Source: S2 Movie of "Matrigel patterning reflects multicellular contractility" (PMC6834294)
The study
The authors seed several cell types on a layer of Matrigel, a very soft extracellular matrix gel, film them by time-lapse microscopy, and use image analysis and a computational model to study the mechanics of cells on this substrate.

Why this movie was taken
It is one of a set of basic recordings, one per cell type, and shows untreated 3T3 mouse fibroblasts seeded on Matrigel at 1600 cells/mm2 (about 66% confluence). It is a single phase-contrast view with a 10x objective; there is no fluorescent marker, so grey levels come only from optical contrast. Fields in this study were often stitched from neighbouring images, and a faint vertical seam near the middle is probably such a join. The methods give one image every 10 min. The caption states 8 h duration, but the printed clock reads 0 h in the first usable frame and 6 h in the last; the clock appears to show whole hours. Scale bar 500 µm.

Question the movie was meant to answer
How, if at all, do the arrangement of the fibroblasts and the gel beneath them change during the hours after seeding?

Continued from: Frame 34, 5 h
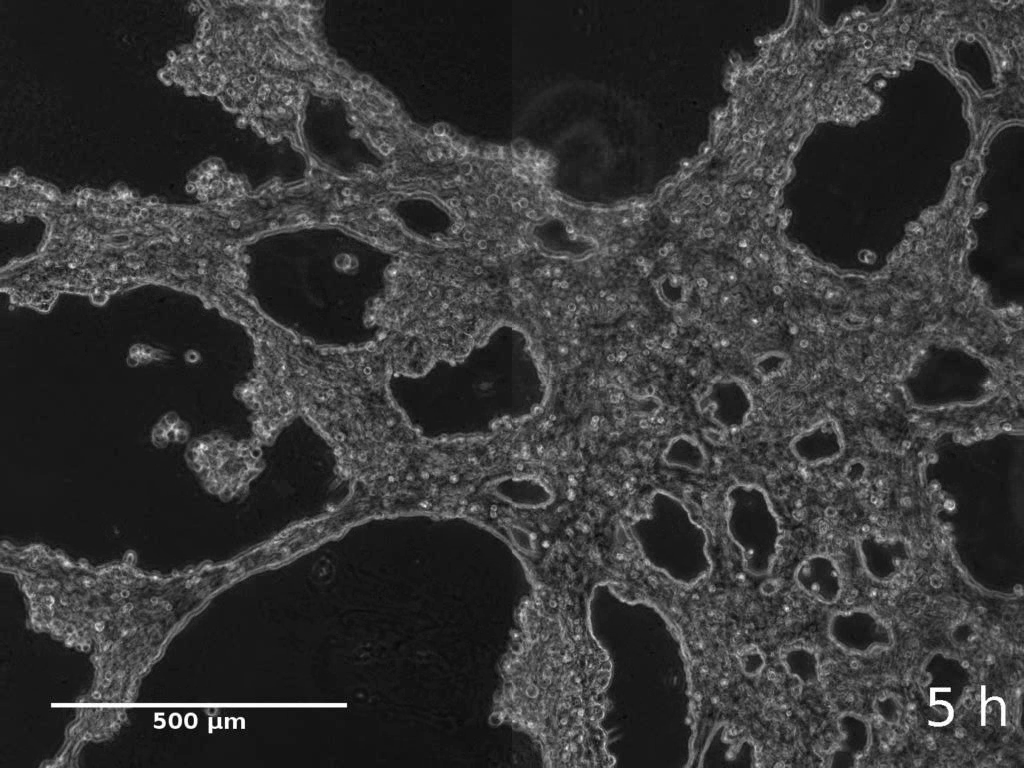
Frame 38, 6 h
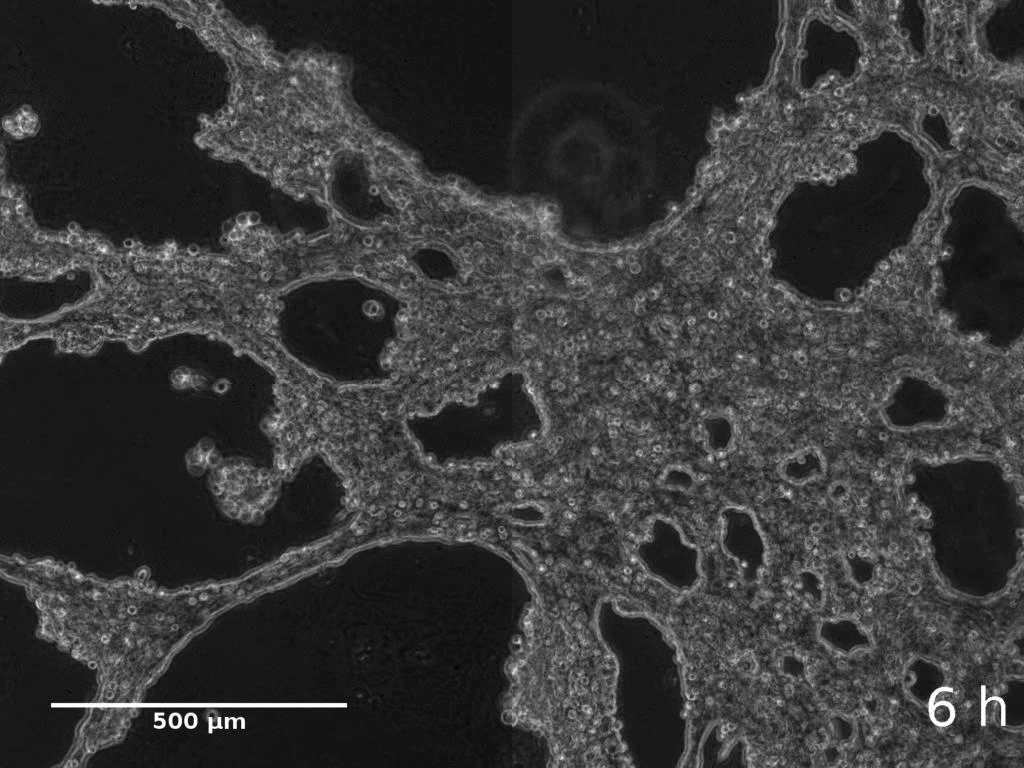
The fibroblast sheet is still contracting, with no sign that gel resistance has caught up with actomyosin pull. The upper-left lobe travels about 120 µm in 40 min at an even pace, near 3 µm/min, the far-left band about 110 µm and the side branch about 70 µm. The right rims move inward by roughly 55 µm, but gaps in the lower-right interior shift only about 20 to 25 µm. Tissue between is compressed: several small gaps seal, and the large gap narrows from about 250 to 220 µm as its outer rim advances on a nearly fixed inner one. The lower-left gap no longer widens, and its upper cord sinks about 40 µm into it; texture on its bare gel stops drifting sideways just as the adjoining rim tissue does.

The doublet in the left gap moves about 90 µm, intermediate between the gap's opposing rims, repeating the pattern expected of cells riding compressed gel. A cluster entering from beyond the upper left suggests that transport reaches well outside the network.

Carriage also promotes joining: the upper-right doublet reaches its gap rim and the loose cluster meets the island. The pointed cluster closes another 20 µm or so on its neighbour, probably aided by local traction.

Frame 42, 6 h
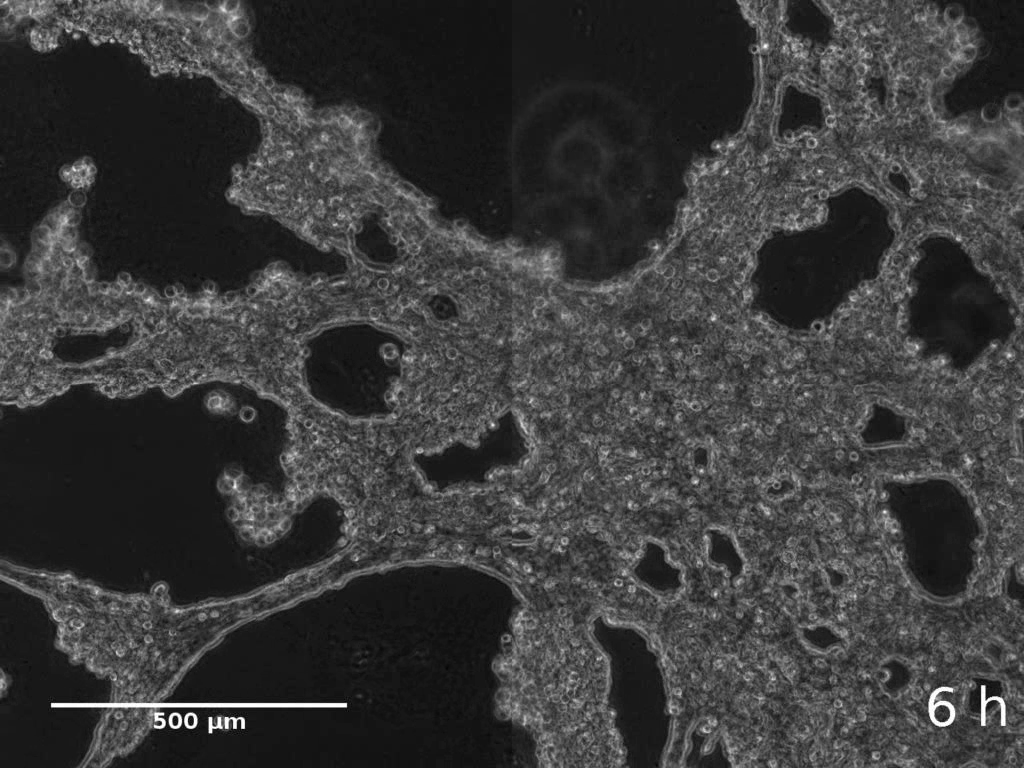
The fibroblast sheet is still contracting at an undiminished pace, but its point of convergence has moved toward the lower middle. Left-hand tissue and the upper-left lobe travel about 100 to 120 µm in 40 min, and a loose cluster beyond them, now meeting the tip of the left-hand lobe, about 135 µm in even steps near 3.4 µm/min. Lower-right gaps, previously almost still, now shift left by about 35 to 45 µm, so the lower right is no longer a fixed anchor: opposing forces across the gel have probably rebalanced. The gel follows, because texture on the bare surface of the lower-left gap reverses and now drifts left at about 3 to 5 µm per image with the adjoining rim.

Compression follows from both sides. The large gap narrows from about 220 to 185 µm, now mainly because its inner rim moves toward the outer one, several small interior gaps seal or shrink to slits, and the lower-left gap, long widening, closes in from both flanks and from above.

The pointed cluster closes only about 10 µm more on its neighbour and rounds up, so local traction adds little here. Blurred outer lobes suggest tissue rising out of focus, perhaps as cells and gel pile up.

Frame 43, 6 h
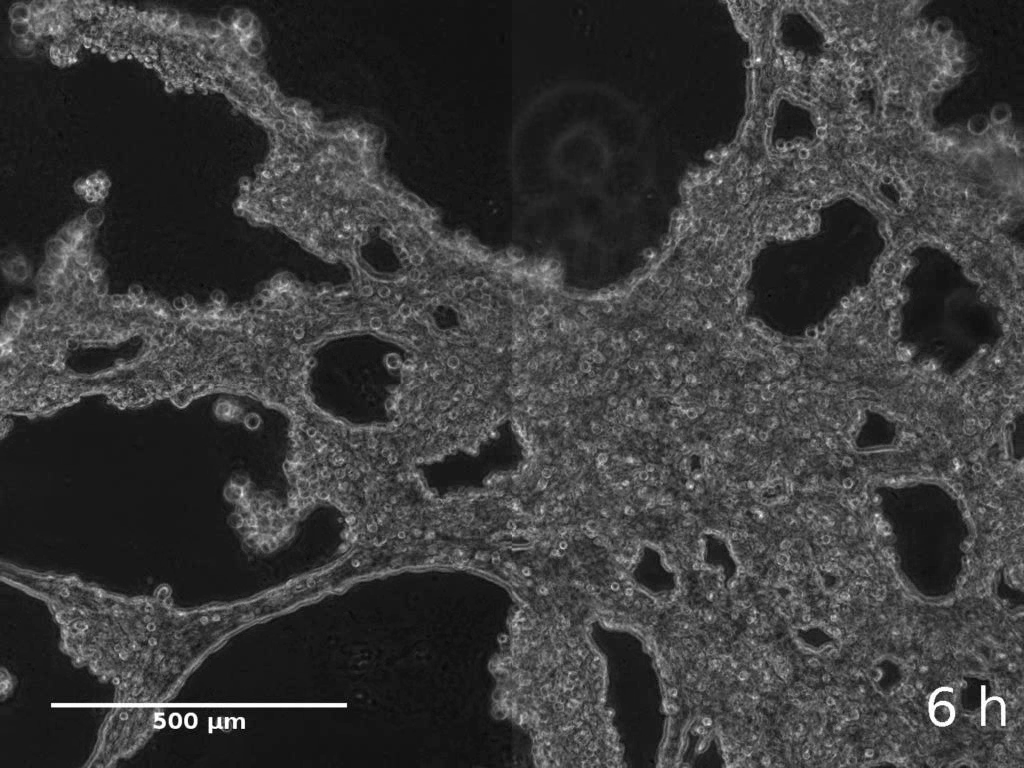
The fibroblast sheet is still gathering toward its lower middle without visible relaxation, so actomyosin pull continues to exceed gel resistance. If this is one 10-min step, the upper-left lobe and the elongated left gap move about 25 µm, while the pointed cluster at the left, nearer the convergence point, moves about 20 µm. Gaps at the lower right move the opposite way by about 15 µm, supporting convergence from both sides.

The pointed cluster and the single cell ahead of it travel together at nearly constant spacing, and the doublet in the left gap moves 15 to 20 µm with its surroundings, as expected if gel carriage dominates over crawling. The large gap loses more than a tenth of its area in this one step, as fast as before, so compression of the sheet continues; the jagged central gap shortens, and several tiny gaps shrink or seal.

The lower-left junction moves less than 10 µm, probably held by balanced pulls along its stretched bridges, while the cord above the lower-left gap keeps sinking by about 10 µm. Cells at the left edge blur further, which fits a change in height but cannot establish pile-up.

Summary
Fibroblasts on soft Matrigel behave as a contractile sheet coupled to a deformable gel: probably actomyosin pulls through cell contacts and integrins, and the gel passes the traction on. At clock 0 h the cells are separate spheres in a patchy near-monolayer. Within that first clock hour they draw into clumps and cords before most have visibly spread. From 1 to 2 h the cords tighten around rounded gaps, and unattached cells move inward with the network. From 3 to 6 h the whole field gathers at a typical 1.1 to 1.7 µm/min, with the left and upper margins at 2 to 3 µm/min. Contraction slows around 3 h, then recovers. Central gaps shrink or seal, leaving about a quarter of those enclosed at 2 h. The lower-left gap opens until about 4 h, then is closed in from 5 h, while its bridge is drawn into a smooth cord. A strand at its corner lets go near 3 h and recoils. The convergence point drifts from the middle to the lower right, then the lower middle. The detached island meets a side branch at 4 h and is joined by 5 h. Contraction had not visibly stopped at the end.

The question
For the cells, the movie answers clearly: dispersed fibroblasts (0 h) become a network (2 h) and then a dense sheet with few interior gaps (6 h). For the gel, it answers well for sideways motion. Faint texture on bare gel in the lower-left gap, visible from 2 h, moves with the neighbouring rim, fades to zero toward the static junction, and reverses at 5 to 6 h when that rim reverses; fixed dust in the same gap stays put. Unattached cells agree: the upper-right doublet travels about 370 µm between 2 and 5 h, by an amount between those of its gap's rims when both could be compared, and faster than the 0.26 to 0.40 µm/min of NIH3T3 cells crawling on polyacrylamide (PMC8637444). In other work, beads in Matrigel move toward MDCK cell masses and nearly stop under Y-27632 (PMC4571640), and in this study's A431 recording blebbistatin or Y-27632 gives smaller gaps. The 3T3 movie has no inhibitor and cannot measure force, gel thickness or matrix remodelling.

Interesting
The pace does not decline over the last 3 h although the sheet keeps compacting. A purely elastic gel should resist more with strain; a gel that flows would not. Matrigel has been treated as a viscous substrate (PMC4571640). Moderate confidence, since growing contractility could also sustain the pace; stop contraction with blebbistatin and see whether the gel springs back.

The texture and streaks on bare gel could be wrinkles marking stress lines, or material left by departing cells. Their motion with the gel is well supported, their nature is not; combine fluorescent laminin or embedded beads with a membrane label.

Outer lobes blur by 6 h while the interior stays sharper. The edge may lift or pile up, as MDCK sheets on Matrigel do when they fold into a tulip-hat form (PMC4571640). Low to moderate confidence, since focus drift could contribute; take confocal stacks with labelled gel, with and without blebbistatin.

